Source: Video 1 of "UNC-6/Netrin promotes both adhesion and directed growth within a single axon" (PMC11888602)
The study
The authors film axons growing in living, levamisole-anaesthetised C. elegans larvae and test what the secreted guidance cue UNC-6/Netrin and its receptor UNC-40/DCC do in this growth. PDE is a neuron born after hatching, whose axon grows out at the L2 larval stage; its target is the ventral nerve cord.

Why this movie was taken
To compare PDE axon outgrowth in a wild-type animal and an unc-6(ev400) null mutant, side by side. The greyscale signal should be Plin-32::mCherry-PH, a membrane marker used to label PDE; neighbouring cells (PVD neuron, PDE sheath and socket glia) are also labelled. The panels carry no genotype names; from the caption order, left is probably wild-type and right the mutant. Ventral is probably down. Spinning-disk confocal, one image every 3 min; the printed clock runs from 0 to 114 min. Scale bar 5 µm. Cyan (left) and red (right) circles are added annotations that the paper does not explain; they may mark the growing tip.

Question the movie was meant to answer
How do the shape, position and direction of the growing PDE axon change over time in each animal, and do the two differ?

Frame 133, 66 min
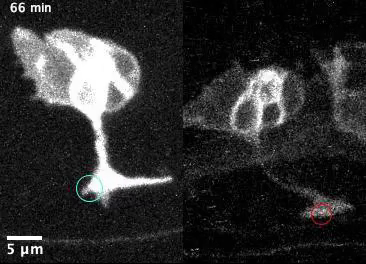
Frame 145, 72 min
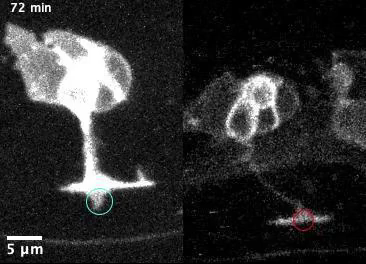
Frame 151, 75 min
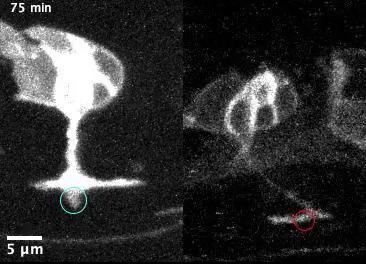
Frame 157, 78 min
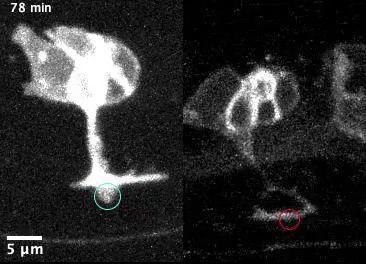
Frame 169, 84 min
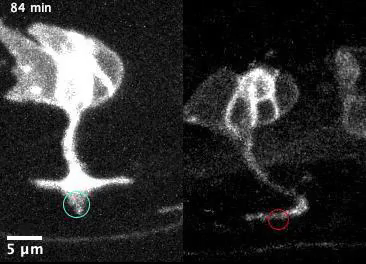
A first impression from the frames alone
A possible second stopping line about 4-5 µm from the cord, which the wild-type lobe pauses at and passes but the mutant does not. Seen: the wild-type growth cone first stops about 8 µm from the cord process. Its new ventral lobe then holds 4.5-5 µm from the cord from 66 to 78 min before a narrow finger goes on. By 105-114 min the broad sheet still ends roughly 4 µm short while only the finger continues. When drift brings it into view (for example 75, 84, 96 and 105 min), a faint longitudinal line lies about 4 µm dorsal to the wild-type cord process. The mutant bar stays 4-5 µm from its cord process, along a faint longitudinal line. Inference: ventral growth may face two barriers, perhaps the lateral muscle edge and then a sublateral process or mid-muscle structure. The mutant would then fail at the second, not at the first where the wild type stalls. This would change the reading from a general loss of ventral growth to a failure at one particular crossing.

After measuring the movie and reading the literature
No clear second barrier for the growing axon
In the one wild-type worm filmed here the axon slows briefly on its way to the ventral nerve cord, but the faint line proposed as a second barrier does not match that pause, and the mutant's stopping place is most simply the one intermediate target the paper already describes.

The decisive tests could not be run: many animals per genotype, roll-corrected stacks and tissue markers. What follows rests on one wild-type and one unc-6 animal, plus the figures.

A PDE axon growing to the ventral nerve cord stops first at the sublateral region, spreads sideways, then sends a branch on. The first reader proposed a second stopping line 4-5 µm from the cord, which wild-type passes and the mutant does not.

The slow phase is real in this animal. The lobe tip moves from 4.7 to 3.9 µm from the cord between 66 and 81 min, then covers about 2.4 µm in the next 9 min; the authors' circles agree. An earlier probe reached 4.6 µm and withdrew. The later sheet edge is not fixed, reading 4.4 to 2.4 µm.

The proposed landmark does not fit. The wild-type line lies 2.3-2.8 µm from the curving cord, not 4 µm, and its visible end is about 13 µm from the axon. In the mutant, a faint line crosses the field before the axon arrives and the first bar forms on it; the second bar is at 4.7 µm, with a weak line at 2.6-3.0 µm. So the bar sits on the line in 1 of 2 episodes.

Raw distances should not align the panels. On first approach the mutant passes from 10.0 to 5.3 µm in 6 min. Against me, it later lingers at 5.5 and at 8-9 µm, though while retracting and re-growing. A second wild-type animal, in Fig. 2A, makes its only bar about 4 µm from the cord, and the paper plots the interval as about 5 µm. Scale is also in doubt: the wild-type cell cluster is 19 µm wide by the movie's bar but about 14 µm by that of Fig. 1B (by eye).

In the one other movie that tests a line, a madd-2 animal, the growth cone crosses it without a long stop. Figs 2A, 3A and 4A show similar unlabelled lines. I infer other labelled processes; their identity is untested.

The paper already reports the pause, the target and the mutant's failure beyond it, and its example branch advances with small halts. The simplest reading is one known target at a variable projected distance, then irregular growth. A weak role for secondary tracts is not excluded. Fig. 2 supplement 1 was not opened.

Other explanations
1. Two anatomical barriers, with the mutant failing at the second (the reader's view; about 7%). For: one slow phase and similar raw numbers. Against: the wild-type line is at 2.3-2.8 µm and ends 13 µm from the axon; no mutant stop near 8 µm on first approach; the line is crossed without a long stop in the 1 movie that tests it (a madd-2 animal).

2. Extra labelled tracts are minor contact points that slow tips briefly (about 15%). For: the mutant bar forms on a line at 12-30 min; in Fig. 4A a wild-type branch ends near an intermediate line at 78 min. Against: the second mutant bar sits about 1.7-2 µm dorsal to the line; the madd-2 cones in Fig. 4A stop well dorsal to theirs.

3. Body roll or unequal magnification alone makes the 8 versus 4-5 µm difference. Compatible with the best explanation; supported by the scale-bar mismatch, untested without z-stacks.

4. The pause is only threshold or drift (about 3%). Lobe segmentation and the authors' circles agree, which speaks against it.

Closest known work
PMC11888602 (source, opened): same pause, same intermediate target, same unc-6 failure; it describes one target, not two. PMC11760026 (opened by passages): says VD growth cones interact with dorsal muscles to pass the strong muscle-hypodermis-cuticle adhesion; same kind of barrier, but dorsal growth of other neurons. Knobel et al. 1999 (not opened; as described in the source text): dorsally growing cones stall at longitudinal tracts and muscle borders. PMC11864753 (Insight, not opened beyond the search opening). Left as new: nothing established, only an unexplained slow phase in one animal.

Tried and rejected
Sheet-edge measure in a check (captured cord and scale bar; redone). Treating the wild-type edge line as an advancing axon tip: its end keeps a nearly constant distance from the shaft. Line readings before about 72 min in a check are noise and were not used. Looking by eye for a second plateau in other movies: low power, no wild-type among them. Magnification check of the mutant panel against Fig. 2A: inconclusive.

